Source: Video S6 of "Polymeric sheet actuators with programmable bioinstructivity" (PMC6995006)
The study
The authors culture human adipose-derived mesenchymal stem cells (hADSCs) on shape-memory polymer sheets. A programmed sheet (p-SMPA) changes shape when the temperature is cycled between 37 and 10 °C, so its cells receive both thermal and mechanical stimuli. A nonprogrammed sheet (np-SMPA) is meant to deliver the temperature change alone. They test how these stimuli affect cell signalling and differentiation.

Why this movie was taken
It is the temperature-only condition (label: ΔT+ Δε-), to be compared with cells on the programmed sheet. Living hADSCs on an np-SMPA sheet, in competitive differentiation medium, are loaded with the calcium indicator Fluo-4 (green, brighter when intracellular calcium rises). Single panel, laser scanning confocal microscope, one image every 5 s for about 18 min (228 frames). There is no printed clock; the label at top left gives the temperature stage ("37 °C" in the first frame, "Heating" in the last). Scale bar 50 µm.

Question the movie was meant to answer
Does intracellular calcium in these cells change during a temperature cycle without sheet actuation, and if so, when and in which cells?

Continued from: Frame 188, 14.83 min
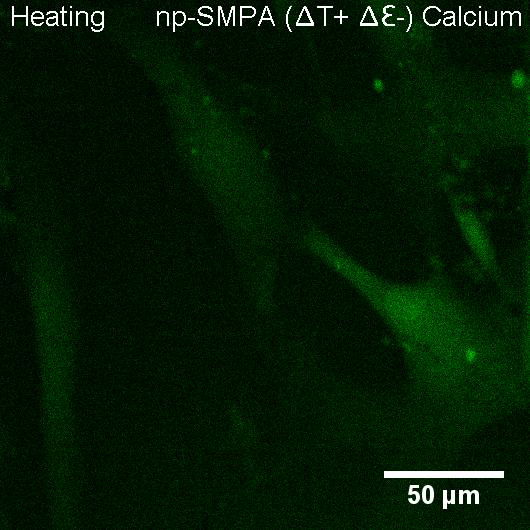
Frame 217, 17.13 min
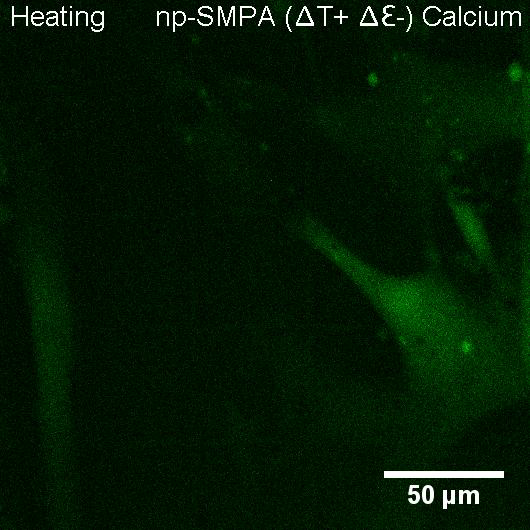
The broad cell rests at its starting calcium level after about three minutes of rewarming, so no raised signal is left for its pumps and SERCA to clear. Its Fluo-4 stays flat from 14.83 min, within about 10% of its 37 °C value in cytosol, process and presumed nucleus, with no spike or wave. The small neighbour is also flat, somewhat below its own baseline. Rewarming thus evokes no calcium rise in these cells.

The spindle-shaped cell loses nearly all its cytosolic signal, mostly by about 16 min, and stays faint. Calcium clearance alone should return it to its dim but visible 37 °C level, not close to background. Its fade is smooth while the broad cell holds steady, and two of the three flank puncta keep their brightness. A focal plane near the sheet that misses this cell's body could give this picture. So could vesicle-trapped dye outlasting dye that leaks from the cytosol, so membrane damage is not excluded.

The cells drift together about 3 µm without appreciable stretch.

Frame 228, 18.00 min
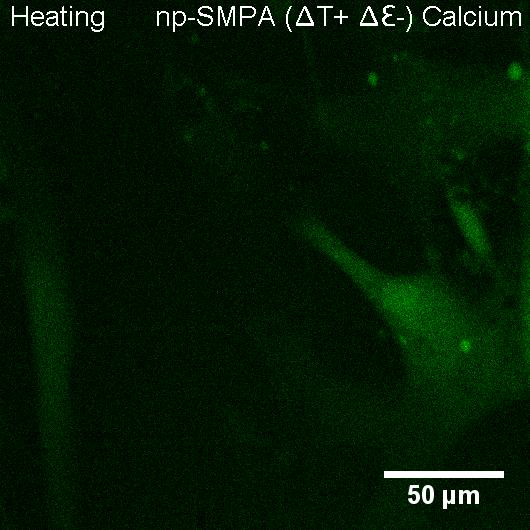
The broad cell stays at its starting calcium level about four minutes into rewarming, and the small neighbour stays flat a little below its own. Fluo-4 does not change clearly over these 52 s in cytosol, process or presumed nucleus, and there is no spike or wave. The label still reads "Heating", so 37 °C has not been reached, but the cold-phase excess was already gone before heating began. The movie therefore cannot show that rewarming reversed it.

The spindle-shaped cell stays close to background while its flank puncta persist without weakening, which does not separate loss of focus from dye leakage. The cells shift by less than 1 µm, without visible stretch.

Over the whole cycle, then, temperature without sheet actuation is accompanied by a slow, graded rise during cooling in most cells in view. It comes earliest in the spindle-shaped cell and latest in the far elongated cell. In the broad cell and the small neighbour it had vanished by the time the view cleared at 10 °C. Focus changes and a temperature-sensitive dye could account for part of it, and no repeated oscillation or cell-to-cell signal is seen.

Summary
These adipose-derived stem cells keep cytosolic calcium low by pumping it out and into the endoplasmic reticulum against leak and entry. At 37 °C (0–4.6 min) Fluo-4 stayed dim and steady. During cooling it crept up first in the spindle-shaped cell (by about 6.4 min), then climbed in nearly all cells from about 7 min, to 2.5–3 times baseline by 9 min. The spindle-shaped cell held this until 12.5 min, the broad cell slipped slightly, the small neighbour lost about a third, and the far elongated cell rose and fell later (8.9–12.5 min). Chilled pumps or cold-sensitive entry could cause this. No cell oscillated repeatedly or passed on a wave.

At 10 °C light was lost across the whole field (12.6–12.9 min), then the sheet jumped about 7 µm. Afterwards, still before heating (from 14.04 min), the broad cell was back at its 37 °C level and the small neighbour at or below its own. Both stayed flat from about 14.9 min. The spindle-shaped cell started higher and faded almost to background. The cells drifted together without visible stretch.

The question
Partly answered. Fluo-4 changes during a temperature cycle without visible actuation: it rises gradually during cooling, mainly between about 7 and 9 min, in most cells. The presumed vesicle brightened only by about a third while the broad cell's body rose about 2.5-fold, so focus alone is an incomplete explanation. In the paper's glass movie, also temperature-only, cells flash individually at 37 °C and their signal falls through most of cooling, so cold does not simply brighten the dye in every cell. In other mesenchymal stem cells, cooling below 19 °C raised calcium through the cold-sensitive channel TRPM8 [PMC10716030], so a real rise is plausible. Yet the excess in the broad cell and the small neighbour was gone at 10 °C before heating, so either calcium fell in the cold or the section height had exaggerated it. Rewarming cannot be credited with reversal, and the movie ends still labelled "Heating". Few cells are seen.

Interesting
First, the spindle-shaped cell is almost gone by 18.00 min, although the broad cell is at its starting brightness and the spindle cell's flank puncta persist. It may have leaked cytosolic dye through a damaged membrane. Confidence is low to moderate: debris near the upper cell is sharper than at the start, so the focal plane has not fully returned. Propidium iodide, a membrane dye and z-stacks would test this.

Second, the far elongated cell brightened about two minutes after its neighbours, doubling between 8.9 and 10 min and fading by 12.5 min while the spindle-shaped cell held steady. Cells may differ in pump capacity or cold-sensitive entry. Confidence is low, because a tilting focal plane could do the same. Ratiometric imaging of many cells, with calcium-free medium or SERCA and TRPM8 inhibitors, would help.

Third, presumed nuclei stood out during cooling (7.61 and 12.61 min) but blended into the cytosol by 13.64 min, still at 10 °C. This could reflect nuclear calcium, dye behaviour or, more probably, the optical section's height. Confidence is low. A nuclear stain, a nucleus-targeted ratiometric indicator and z-stacks would separate these.

